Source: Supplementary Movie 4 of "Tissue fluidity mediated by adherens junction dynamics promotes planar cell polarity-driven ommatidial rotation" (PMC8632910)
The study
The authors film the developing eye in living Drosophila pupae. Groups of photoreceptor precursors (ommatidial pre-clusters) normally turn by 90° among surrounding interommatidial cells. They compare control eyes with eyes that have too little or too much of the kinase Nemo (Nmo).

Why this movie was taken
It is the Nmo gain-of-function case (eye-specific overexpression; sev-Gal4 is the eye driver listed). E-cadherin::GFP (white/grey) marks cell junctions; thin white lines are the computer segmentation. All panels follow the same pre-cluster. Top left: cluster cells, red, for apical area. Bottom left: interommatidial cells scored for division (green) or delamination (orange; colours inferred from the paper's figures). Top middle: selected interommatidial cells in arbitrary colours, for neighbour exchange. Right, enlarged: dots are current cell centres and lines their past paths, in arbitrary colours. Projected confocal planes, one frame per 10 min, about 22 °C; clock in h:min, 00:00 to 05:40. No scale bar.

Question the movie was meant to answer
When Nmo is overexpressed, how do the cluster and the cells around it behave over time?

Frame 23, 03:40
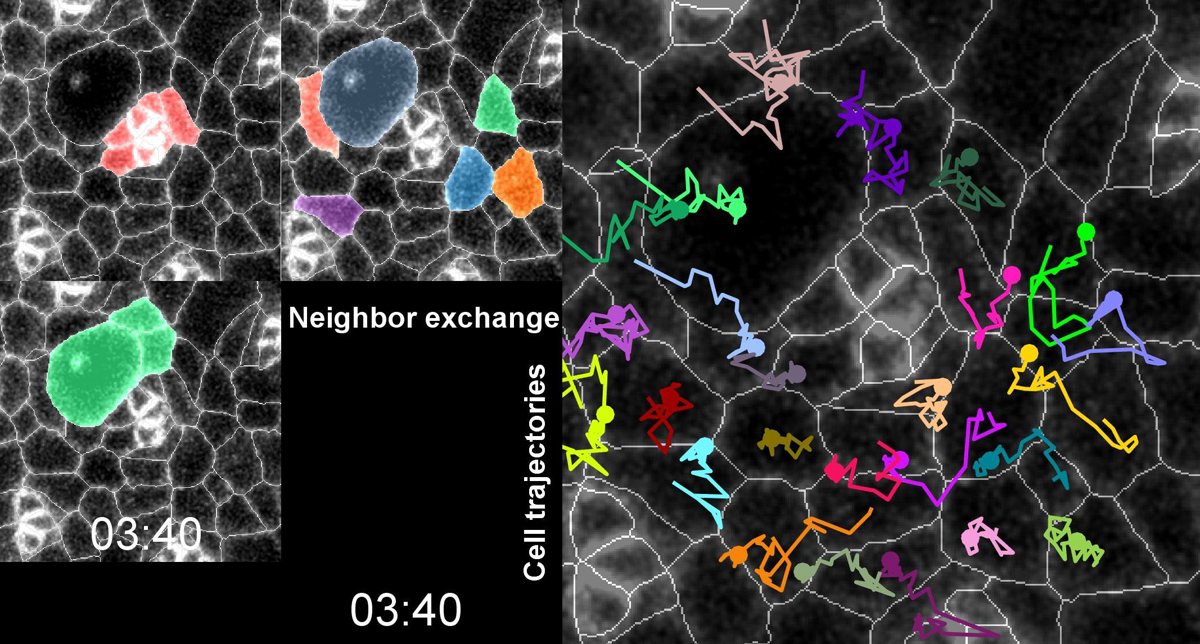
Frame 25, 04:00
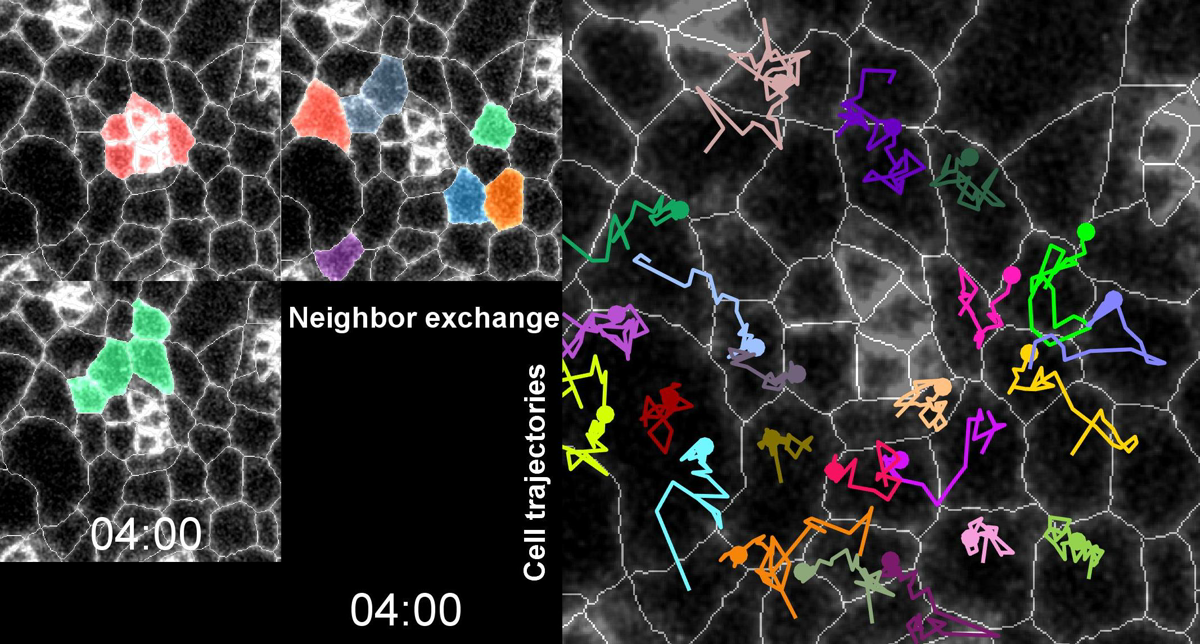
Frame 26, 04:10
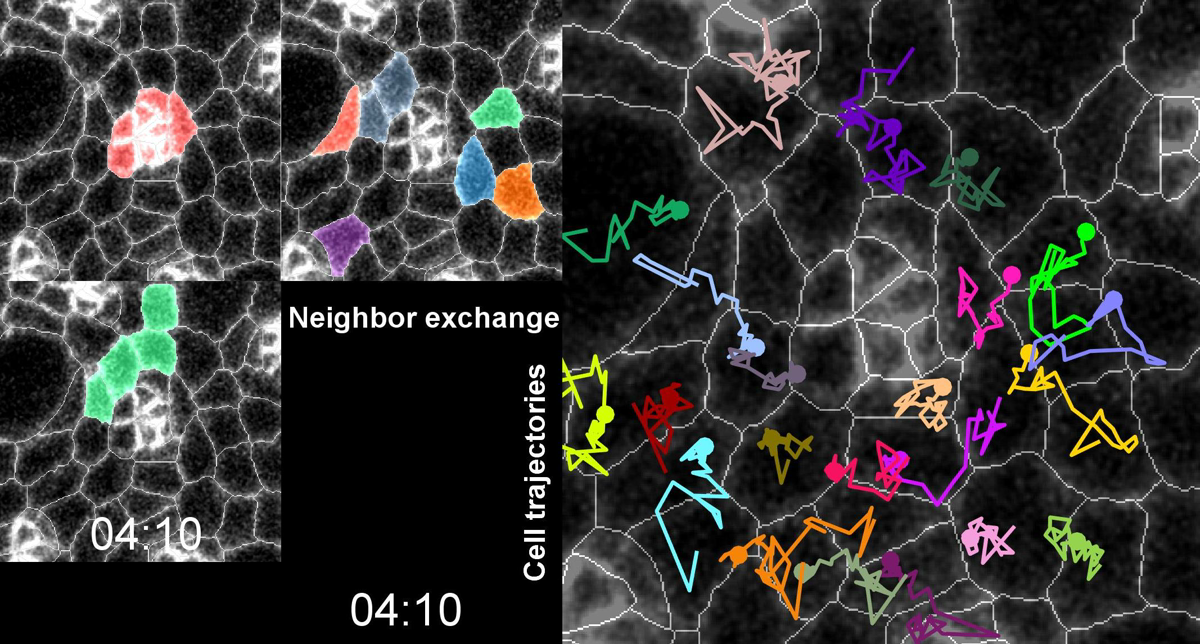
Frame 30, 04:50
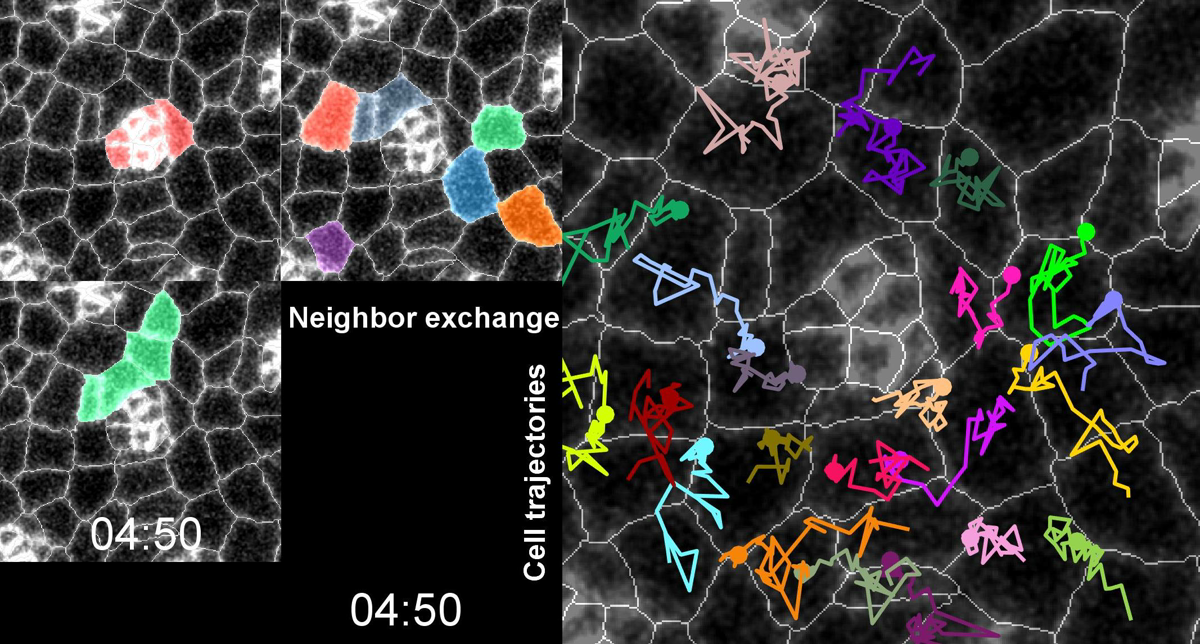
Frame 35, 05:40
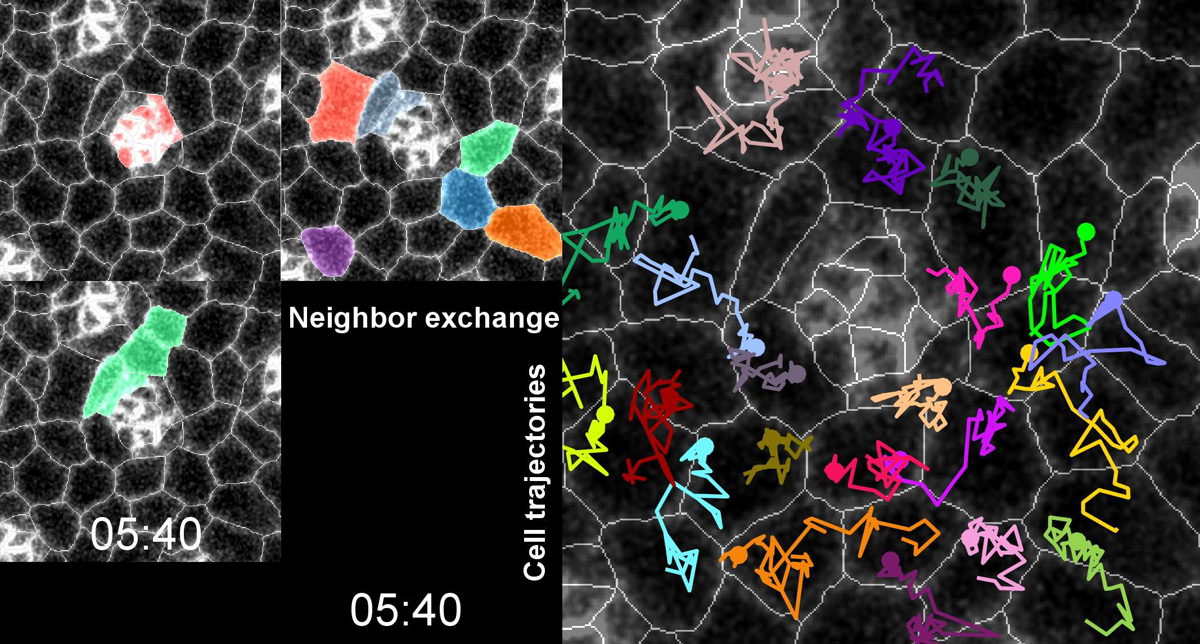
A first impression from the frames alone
The small turn comes late, as the cluster constricts and nearby mitoses stop. Seen: large mitotic apices press on or near the cluster up to about 04:30, and none presses on it after 04:50. In the same late period the cluster falls to about two thirds of its starting area and its internal axes settle about 20 degrees counterclockwise. Three events coincide: quiet surroundings, constriction and turning. Inference: either constriction makes the cluster a stiffer unit, or the end of mitotic buffeting lets a weak turning bias show. Unequal shrinkage of members could also shift axes without true rotation.

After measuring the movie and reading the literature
Late eye-cluster turn coincides with shrinkage; already plotted
In one fly eye cluster with too much Nemo, the photoreceptor group shrinks and turns about 10 degrees late in the movie, but the paper already plots turning together with shrinking, and neither the end of nearby divisions nor shrinkage alone accounts for turning in the comparison movies.

As photoreceptor clusters mature in the fly eye they shrink apically and turn, while cells around them divide and then stop. The first reader saw all three changes meet late in one Nemo-overexpressing cluster and suggested that shrinkage, or the end of mitoses, let it turn. What would prove cause (blocking mitosis or myosin, many matched clusters) cannot be done here, and the one test of a tight link failed: step changes in area and angle were not significantly related in 6 of 6 comparisons.

The late change is seen, but smaller and less sharp than stated. I linked five core cells by hand through 35 frames. The core ends at 65% of its first area, the whole cluster at 74%. From frames 26-29 to 31-35 the core turns about 10 degrees counterclockwise, 5 of 5 cells alike, with 1.5% residual. Lines between neighbouring clusters turn slightly the other way, so this is not the field rotating. Against it: earlier reference frames leave 5.6-7.3% residual and one cell turns back. The last of 26 windows has the largest turn on all three measures, yet on the R2/R5-like axis, the authors' measure, it barely exceeds an earlier one (9.1 against 8.8 degrees).

Two large mitotic apices abut the cluster, the last at 03:50, not 04:30. Quiet alone does not bring turning: between 01:20 and 03:30, without an abutting mitosis, slopes were -1.3 to 4.1 degrees/h. In the one control cluster turning ran at 9.7 degrees/h with mitoses near and 6.9 afterwards. The paper reports the same over 11 clusters. Shrinkage alone is not enough either: the one nmo loss-of-function cluster shrank to 55% while turning 2.2 degrees/h or less, matching the paper's 17.

The simplest account, inferred, is one pulse of constriction with rotation, as the paper plots, in a genotype known for poorly held pulses and variable angles. Divisions in it fall to zero at about that age, so the coincidence is expected. Against this, the paper's gain-of-function averages rise steadily, and here shrinkage seems to start before the turn.

What is left is weak: the core goes back 3.3 degrees around one mitosis, against a scatter of 2.7. Aligning the authors' 18 gain-of-function clusters to single mitoses would test it. I claim nothing beyond this one cluster.

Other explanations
1. End of mitotic buffeting lets a weak bias show (about 8%). FOR: last of 2 abutting mitoses at 03:50, turn after about 04:40; across the 03:40 mitosis the core goes back 3.3 degrees, near the 2.7-degree scatter. AGAINST: with no large abutting apex (01:20-03:30) the slopes were 4.1, -1.3 and 1.7 degrees/h, versus 14.6, 19.6 and 12.2 in frames 30-35. In the 1 control cluster the slope was 9.7 degrees/h at frames 9-19, when large dark apices are near (frames 12, 14-16, 18, by eye), and 6.9 after frame 19. The paper says the same for 11 clusters.

2. Constriction alone makes the cluster turn or stiffens it (about 10%). FOR: shrinkage fits as first. AGAINST: Movie 3 shrinks to 55% with little turning (1 of 1), as the paper's 17 loss-of-function clusters do (Fig 3b,c). Constriction is not sufficient in that genotype; stiffness was not measured.

3. Unequal shrinkage or junction change, not a turn (about 15%). FOR: radius ratios 0.71-0.92, one flank +2 degrees, axes disagree on onset, 5.6-7.3% residuals and one opposite cell with earlier references. AGAINST: 5 of 5 same sign and 1.5% residual over the late step. It probably explains why one axis shows 20 degrees.

4. Field rotation (about 2%). 3 of 3 neighbour lines turn the other way.

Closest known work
Nearest opened: PMC8632910, the source paper. Same: tissue, genotype, area and angle coupling, decline of divisions, rotation continuing through it. Differs: averages and other examples. Left as new: only the late timing in this one cluster, not enough for a claim.
PMC6731590 (passages opened): integrin mutants rotate asynchronously, and Rho kinase and myosin interact genetically. Same process; no joint area, angle and mitosis timing in the passages read.
PMC7132200 (abstract only): mitotic rounding lowers E-cadherin in Drosophila epithelia; not rotation.
PMC7645651 (abstract only): fluidization in a non-proliferating epithelium; analogy only.
Fiehler and Wolff 2007, myosin II in rotation: seen as a citation, not opened.

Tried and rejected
Red threshold alone lost the saturated core, replaced. Right-panel mitosis detector returned many ordinary cells; the left-panel one also flags enlarged interphase cells, so abutment was judged by eye. First automatic neighbour search failed; seeded tracking worked. Block-matching of tissue rotation crashed and was not rerun. Lagged step correlations had no consistent peak: R2/R5 gave 0.26 at lag 0 but 0.27 at -2 and -0.40 at -1. Control R3/R4 axis not linked; control area from three cells only, noisy. In Movie 3 the two flank cells were seeded by eye. Six searches found no mitosis-timed rotation study; open-access titles and abstracts only.

